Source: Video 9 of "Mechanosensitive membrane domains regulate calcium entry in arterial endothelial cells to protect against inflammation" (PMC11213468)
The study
The authors culture human endothelial cell monolayers in flow chambers, expose them to defined laminar shear stress, and examine how flow relates to cell shape, membrane organisation, calcium signalling and inflammation. Most experiments use human aortic endothelial cells.

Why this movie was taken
It extends the calcium imaging to a non-arterial cell type, human umbilical vein endothelial cells (HUVECs), kept under an arterial level of flow. The cells express the calcium sensor GCaMP (GCaMP5g; green, brighter when intracellular free calcium rises) and were already flow-aligned before recording. Laminar flow of 20 dynes/cm2 continues during filming; no drug is mentioned. It is a single-panel widefield fluorescence view of a live monolayer, recorded for 30 min. The methods give one image every 3 s for calcium imaging, but the file has about 242 frames, so the interval between frames in this file is uncertain. No clock, scale bar or flow-direction arrow is visible in the frames supplied.

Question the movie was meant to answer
Do vein endothelial cells under sustained high laminar flow show changes in calcium over time, and if so, in which cells, where within them, and with what timing?

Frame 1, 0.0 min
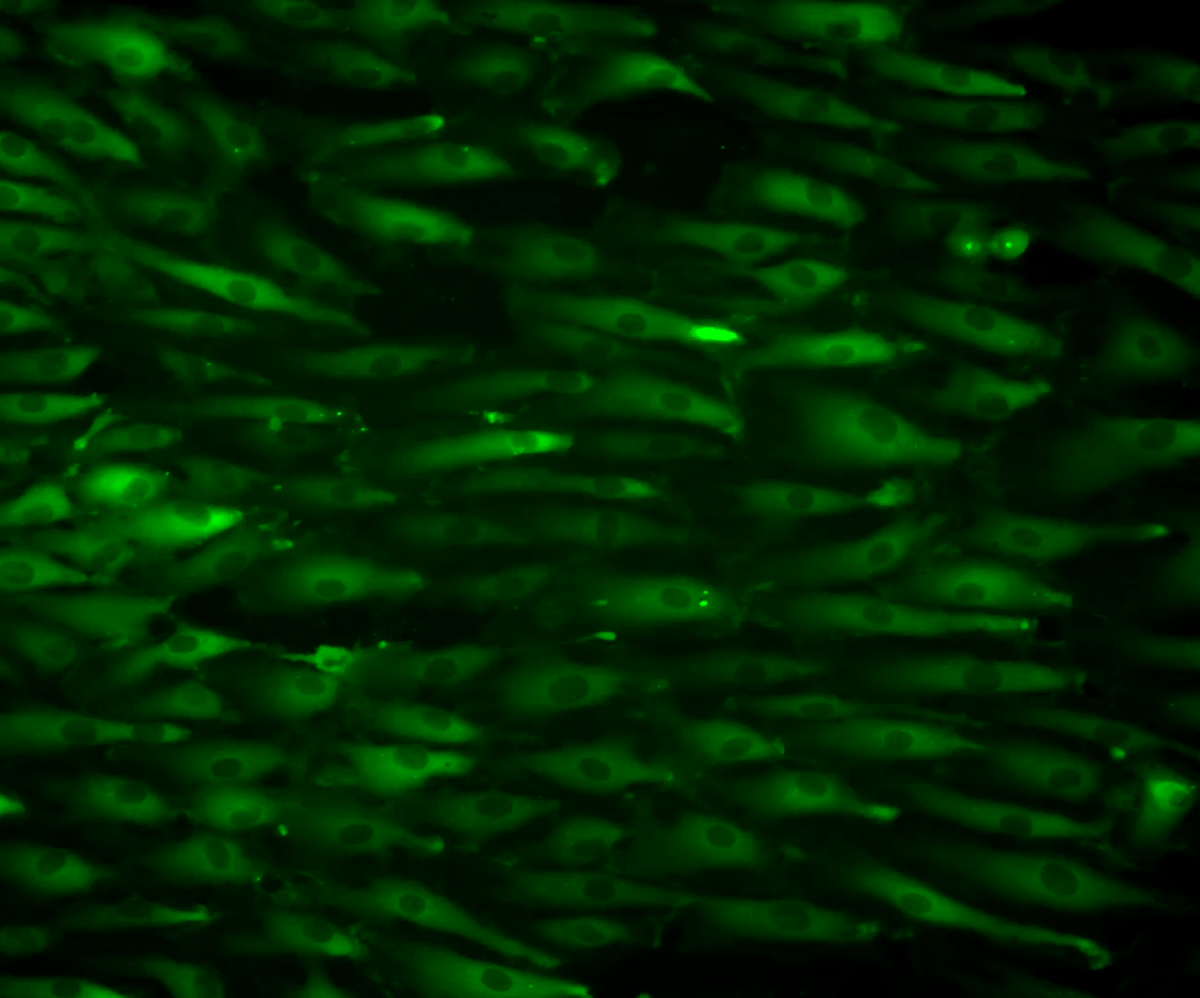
These human vein endothelial cells form the kind of single layer that lines a vessel, and steady flow at an arterial level is dragging on their upper surface. Endothelial cells normally keep cytosolic free calcium low by pumping it into the ER and out across the plasma membrane. From other work, shear can raise it through ATP release acting on purinergic receptors, through channels such as P2X4 and Piezo1, and through IP3-driven ER release, often starting at caveola-rich cell edges. Calcium then feeds eNOS activation and cytoskeletal remodelling. GCaMP will show whether adapted vein cells keep signalling under unchanging flow.

The cells have already adapted: most are elongated along a shared axis, and many are asymmetric, with a broad, thin body at one end and a narrow tail at the other. Which end faces upstream cannot be told here. The sensor fills the cytoplasm but is largely excluded from nuclei, which appear as dark ovals, so it reports mainly cytosolic calcium. Most cells look dim and even, consistent with resting calcium, although expression and cell thickness also set brightness. One cell tip near the centre is far brighter than its surroundings, possibly a local calcium rise confined to one end; only later frames can test that. A few gaps and rounded, probably unhealthy cells interrupt the layer.

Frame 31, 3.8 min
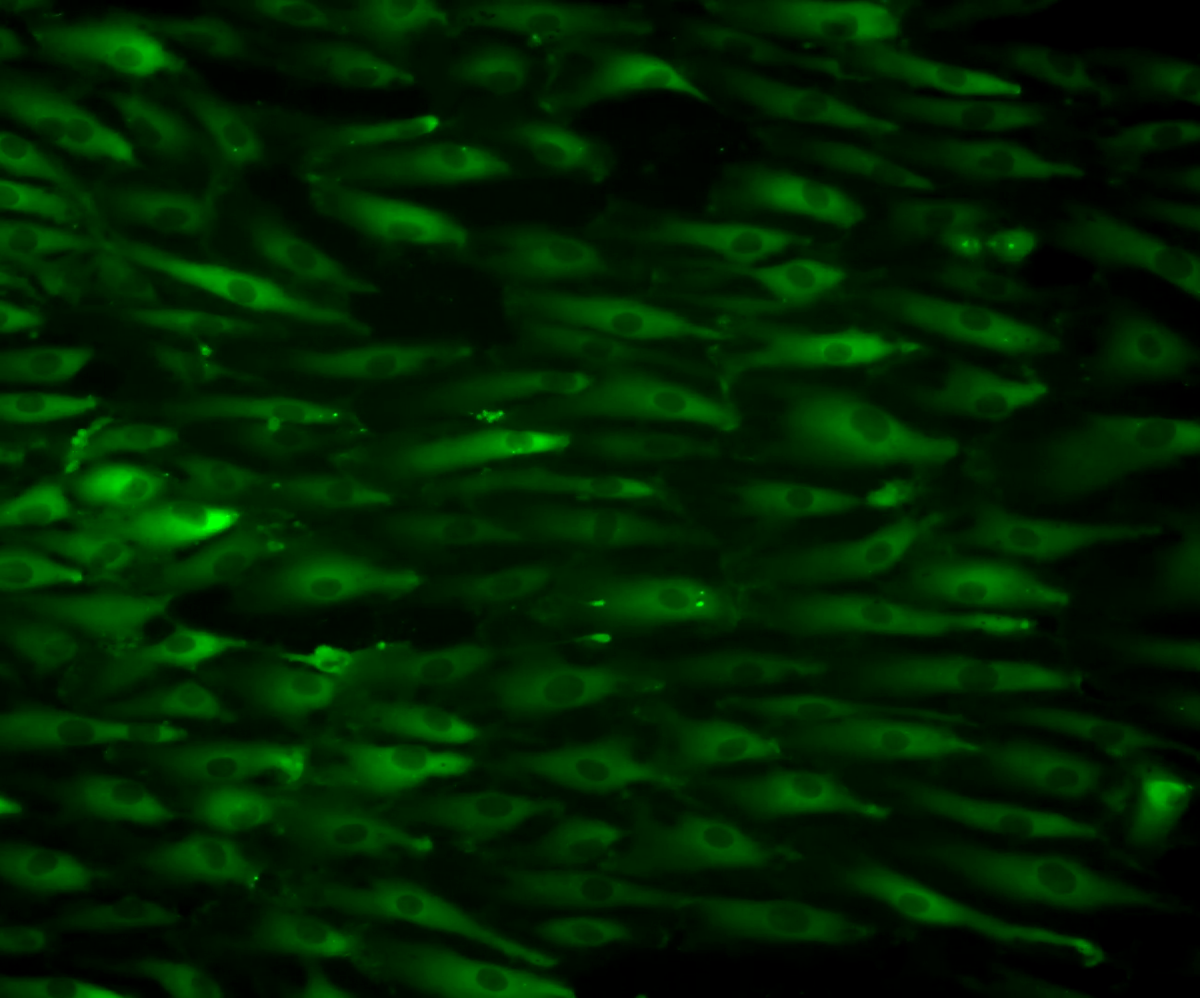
The adapted vein cells are still signalling, mostly in brief calcium rises confined to one end of single cells. The tip flagged earlier supports this: by the next distinct image, 15 s later, its GCaMP signal has fallen to the level of its own cell body, too fast for loss of sensor, while the cell's shape barely changes. Another cell's tip fires at 0.3, 1.8 and 3.8 min and is at rest between, so the same site recovers and fires again about every 2 min. These sites lie mostly at narrow ends facing the same way, suggesting a polarity shared across the layer, although its relation to flow remains unknown.

Two cells respond on a larger scale. A small branched cell lights through its compact body at 0.5 min and is at rest 15 s later. A cell partly out of view brightens at its tip at 2.0 min, then toward and around the nucleus by 2.5 min, and clears by 3.0 min. This order fits channel entry or a small release at the tip, amplified by IP3-receptor release from the ER, with pumps then clearing the calcium. Neighbours mostly do not light up together, which argues against a sheet-wide wave. Persistently bright beads and rounded cells are probably remnants or damaged cells.

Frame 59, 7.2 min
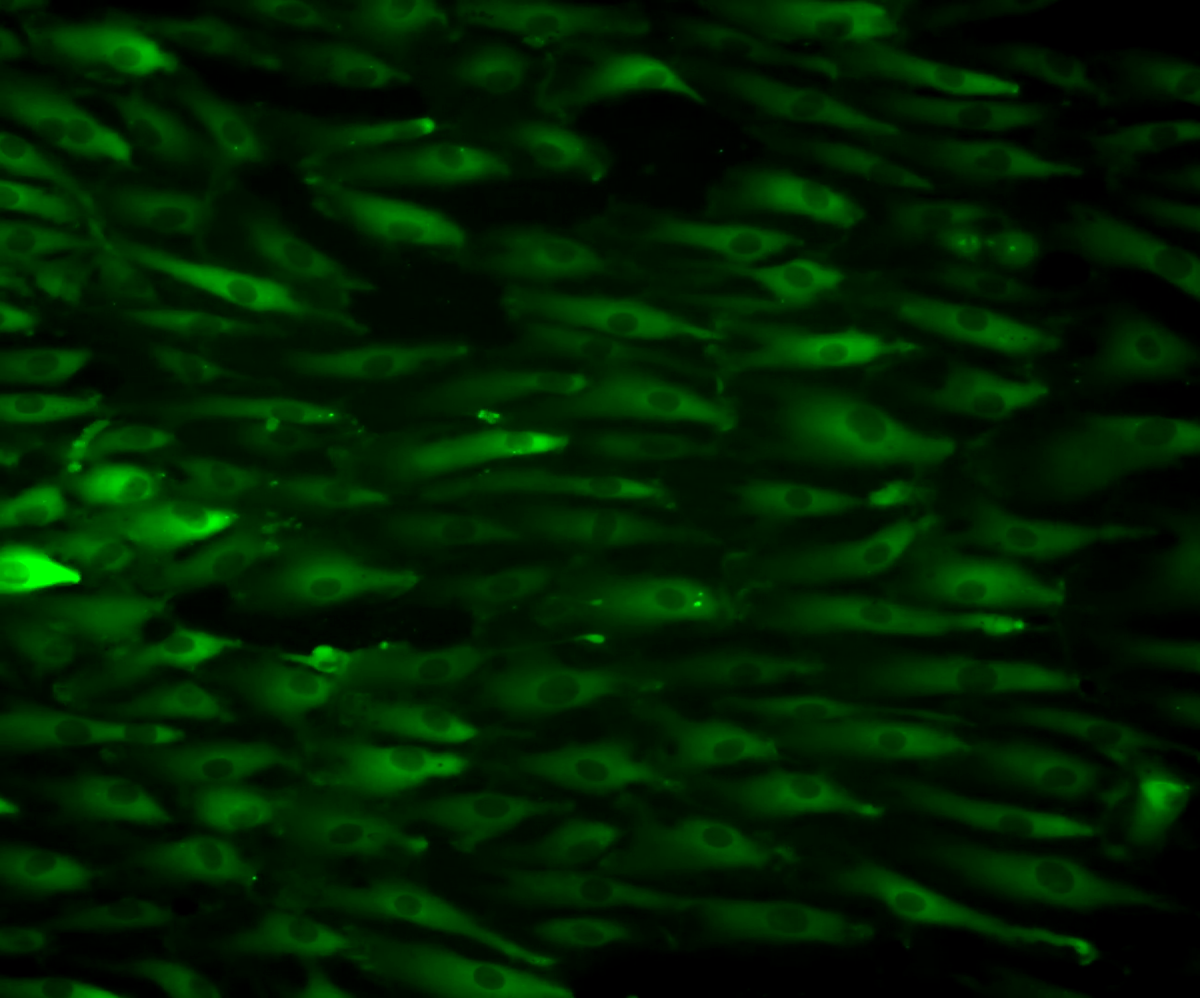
Several vein cells now let calcium rise through most of the visible body instead of keeping it at the tip. At 4.5 min a small cell beside the branched one lights through its body and a thin process, and at 5.3 min the branched cell fires again; each is back near rest 15 s later. By 7.2 min the cell partly out of view, whose signal spread from its tip at 2.0–2.5 min, is intense throughout, having been near rest 15 s before. Shapes barely change, so this is calcium rather than new sensor. A fast, full-body rise fits regenerative release, in which calcium sensitises IP3 receptors on the ER.

Other rises stop short. The cell at the end of the large gap brightens at its gap-facing corner at 4.3 min, spreads partway into its body by 4.5 min and fades by 4.8 min, so a local signal can travel without becoming cell-wide. The cell that is intense at 7.2 min brightened only at its tip at 5.0 min, yet its tip was nearly at rest just before the full rise, so that starting point is unknown. Elsewhere, scattered tips light and clear, usually within one 15 s step. Most cells touching the responders stay at rest, so any spread through gap junctions or released ATP is weak.

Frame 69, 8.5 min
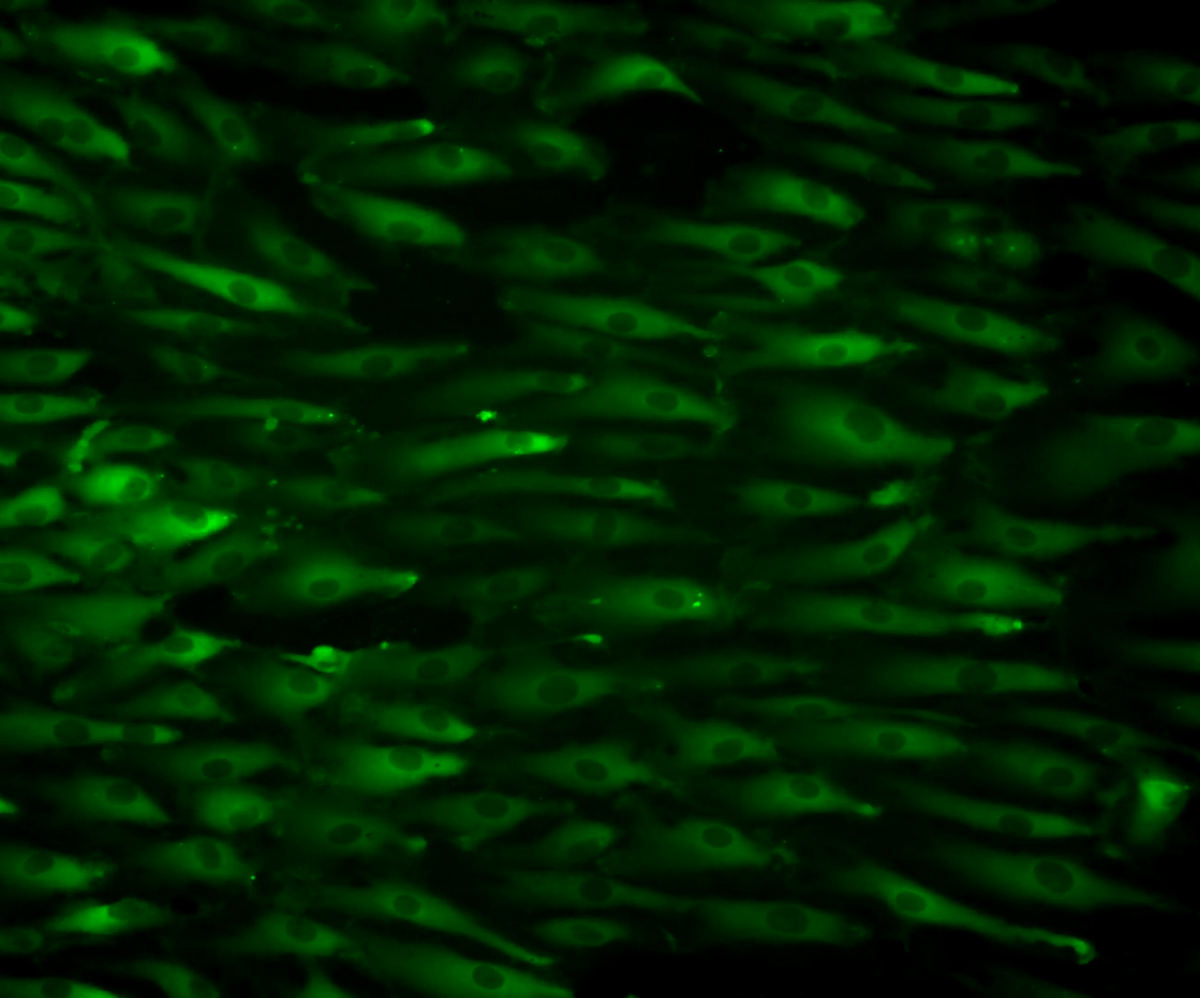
The vein cell that fired throughout its visible body has cleared the calcium quickly: its GCaMP signal is close to rest by 7.5 min, 15 s after it was intense. The cell keeps its shape and stays dim, so this was a reversible transient, not damage. SERCA and plasma-membrane pumps probably removed the calcium once release or entry stopped. No wave follows in its neighbours. Smaller broad rises appear at 7.8 min in the branched cell, whose body had been slightly raised since 7.0 min, and in a dim cell above the large gap; both fade by 8.0 min. At 8.3 min a cell end or fragment capping one narrow tail brightens once and recovers.

By 8.5 min a different cell, several cell widths away, has a rise through much of its body, strongest on the broad side of its nucleus rather than at a tip. Whole-cell signalling therefore isn't peculiar to one cell, though I see no tip signal beforehand that would show where this one began. The narrow end of an adjacent cell lights at the same moment, perhaps through shared ATP or gap junctions, but coincidence is equally possible. A third cell, beside the large gap, brightens only at its tip, again keeping calcium local.

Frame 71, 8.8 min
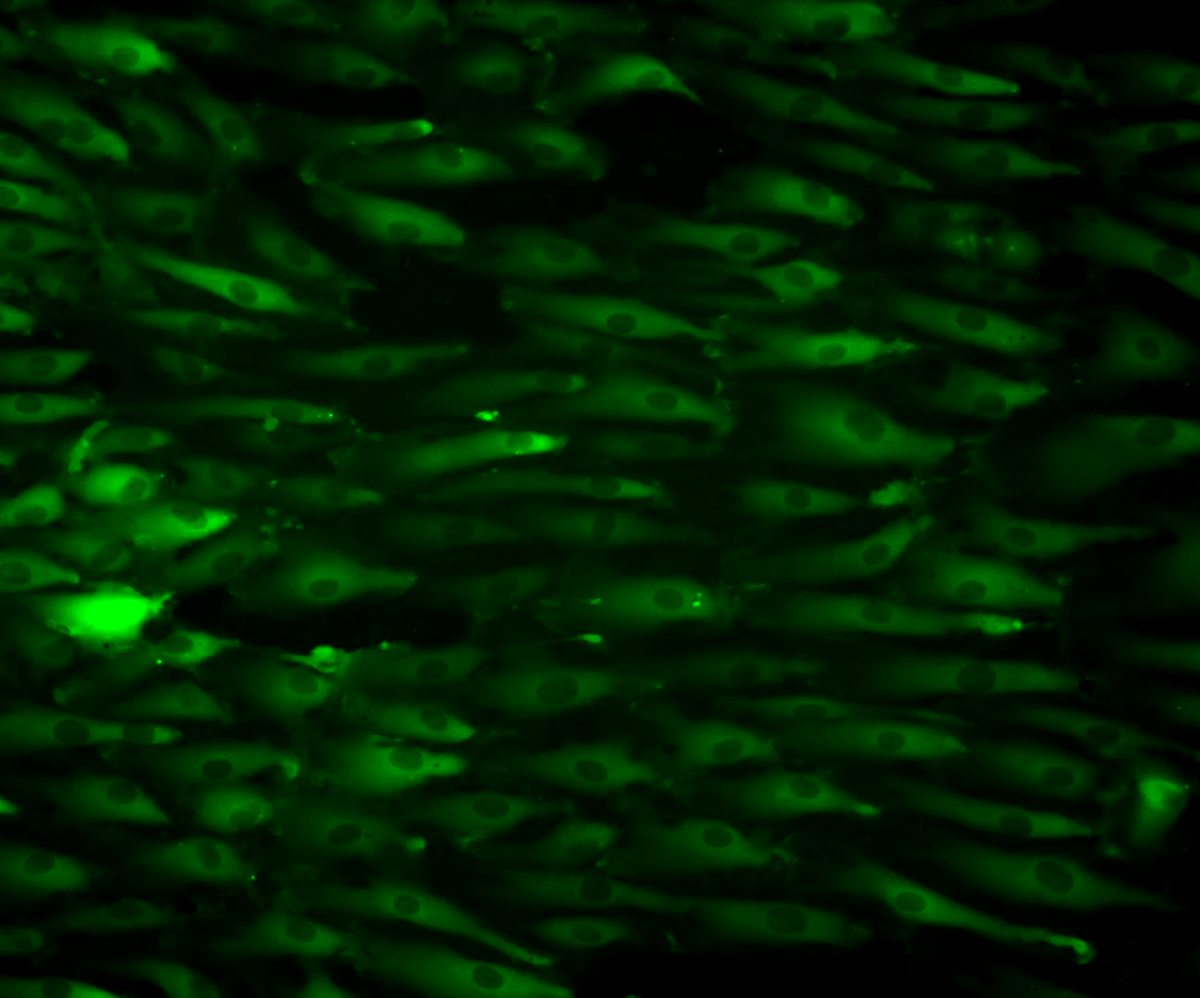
A vein cell at the end of the large gap now floods with calcium. It was dim and even at 8.5–8.6 min, but by 8.8 min its GCaMP signal is the strongest in the layer, picking out fine processes at its edge. The outline stays in place, so calcium rose within the existing cell. This speed fits regenerative IP3-receptor release from the ER, perhaps with channel entry. At 4.3–4.5 min the same cell had a partial rise that began at its gap-facing corner and cleared, so it can both signal and recover; no such local start is visible this time. Cells bordering a gap are poorly supported, and calcium leaking through a torn membrane would look similar at first; rapid clearance would favour signalling. Neighbours stay near rest.

Meanwhile, the cell that fired at 8.5 min and its neighbour's end are both dim by 8.8 min. Each rise fits inside a single 15 s step on either side, too coarse to tell which came first, so a shared trigger remains possible but unproven. The tip beside the gap also fades as another cell's narrow tip lights a few cell widths away, so local signalling continues at scattered sites.

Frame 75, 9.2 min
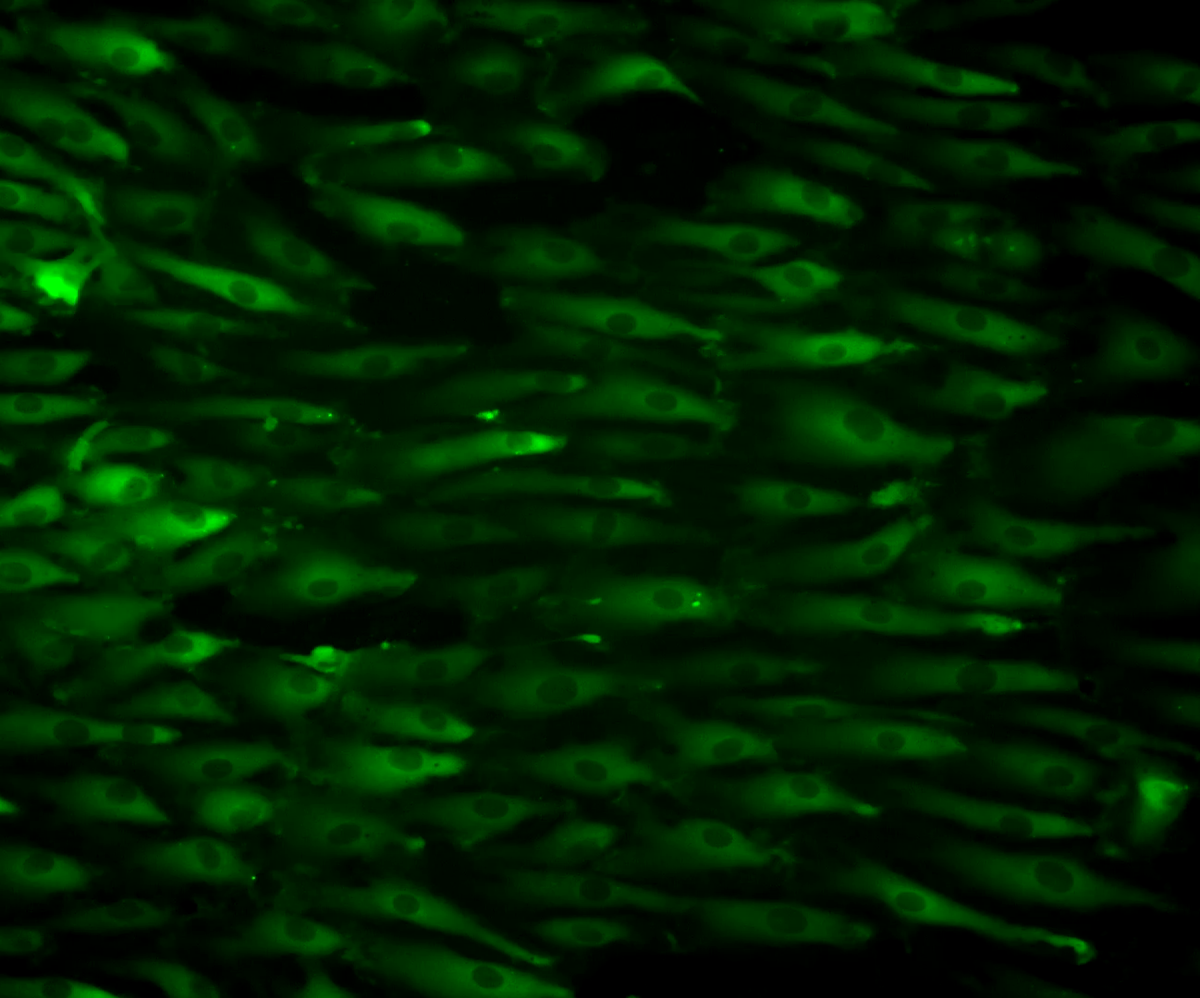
The vein cell at the end of the large gap has cleared its calcium, which favours a reversible signal over a torn membrane. Its GCaMP is intense at 8.8 min, loses most of its rise by 9.0 min and is close to rest by 9.2 min, with its body outline still in place. That fits release or entry shutting off while SERCA and plasma-membrane pumps remove the calcium, though a brief, resealed membrane injury remains possible.

At 9.2 min the branched cell, several cell widths away, fires again, as at 0.5 and 5.3 min; it was at rest at 9.0 min. Signal is strongest in its compact body. Two cells touching it brighten in the same step: one modestly through its body, and one at a thin end that has also lit on its own before, so part of the branched outline belongs to neighbours. Released ATP, gap junctions or a shared stimulus could link the three, but chance overlap of separate events is also possible. The cells between this group and the earlier responder stay at rest, so no wave crosses the layer. Two narrow tips elsewhere brighten near 9.0–9.1 min and fade by 9.2 min, so local signalling continues alongside the rarer whole-cell transients.

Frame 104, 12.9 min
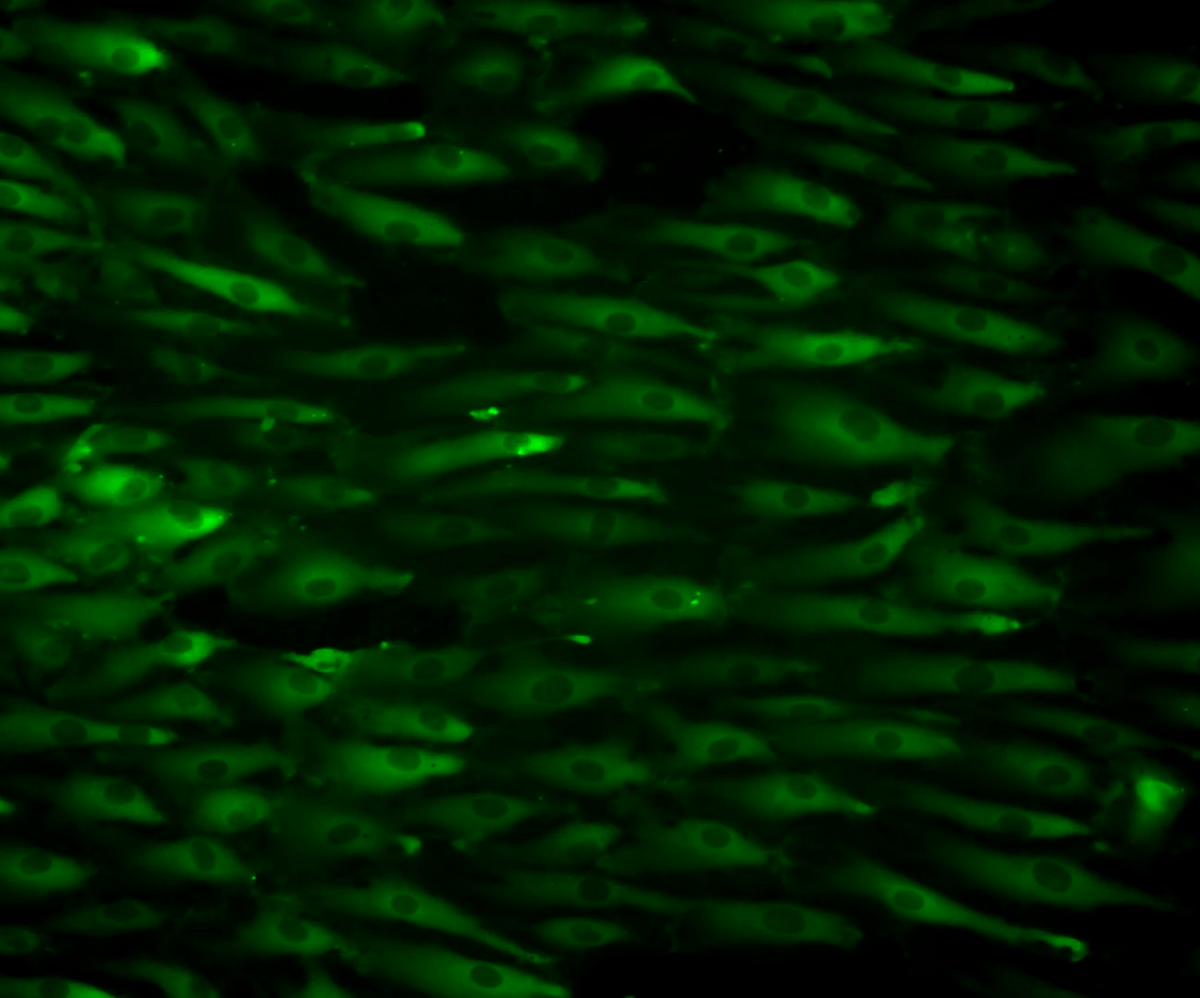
The branched vein cell is a repeat firer: after 9.2 min it clears within 15 s, rests, and rises strongly again at 11.0 min and more weakly at 12.5 min. This adds to rises at 0.5, 5.3 and 7.8 min. Such recovery and repetition make a lasting membrane leak unlikely and favour signalling from stores that refill, probably through SERCA with help from store-operated entry. The intervals vary from about 1.5 to nearly 5 min, so this is not a regular clock. Before the 11.0 and 12.5 min peaks its signal is already slightly raised 15 s earlier, which could be a slow build-up to the threshold for regenerative release; the 9.2 min rise shows no such lead.

The signal is concentrated in the compact body, and fewer of the surrounding processes show at 11.0 min than at 9.2 min, when neighbours were active too. The narrow end of a cell just beside it lights at 10.5–10.8 min, immediately before the 11.0 min rise, but one sequence cannot show coupling. At 9.5 min another cell, above the large gap, lights through its body for a single step, and the cell that fired at 8.5 min has a weaker rise at 11.3 min. Scattered tips keep firing. By 12.9 min most of the layer is quiet, still aligned and intact.

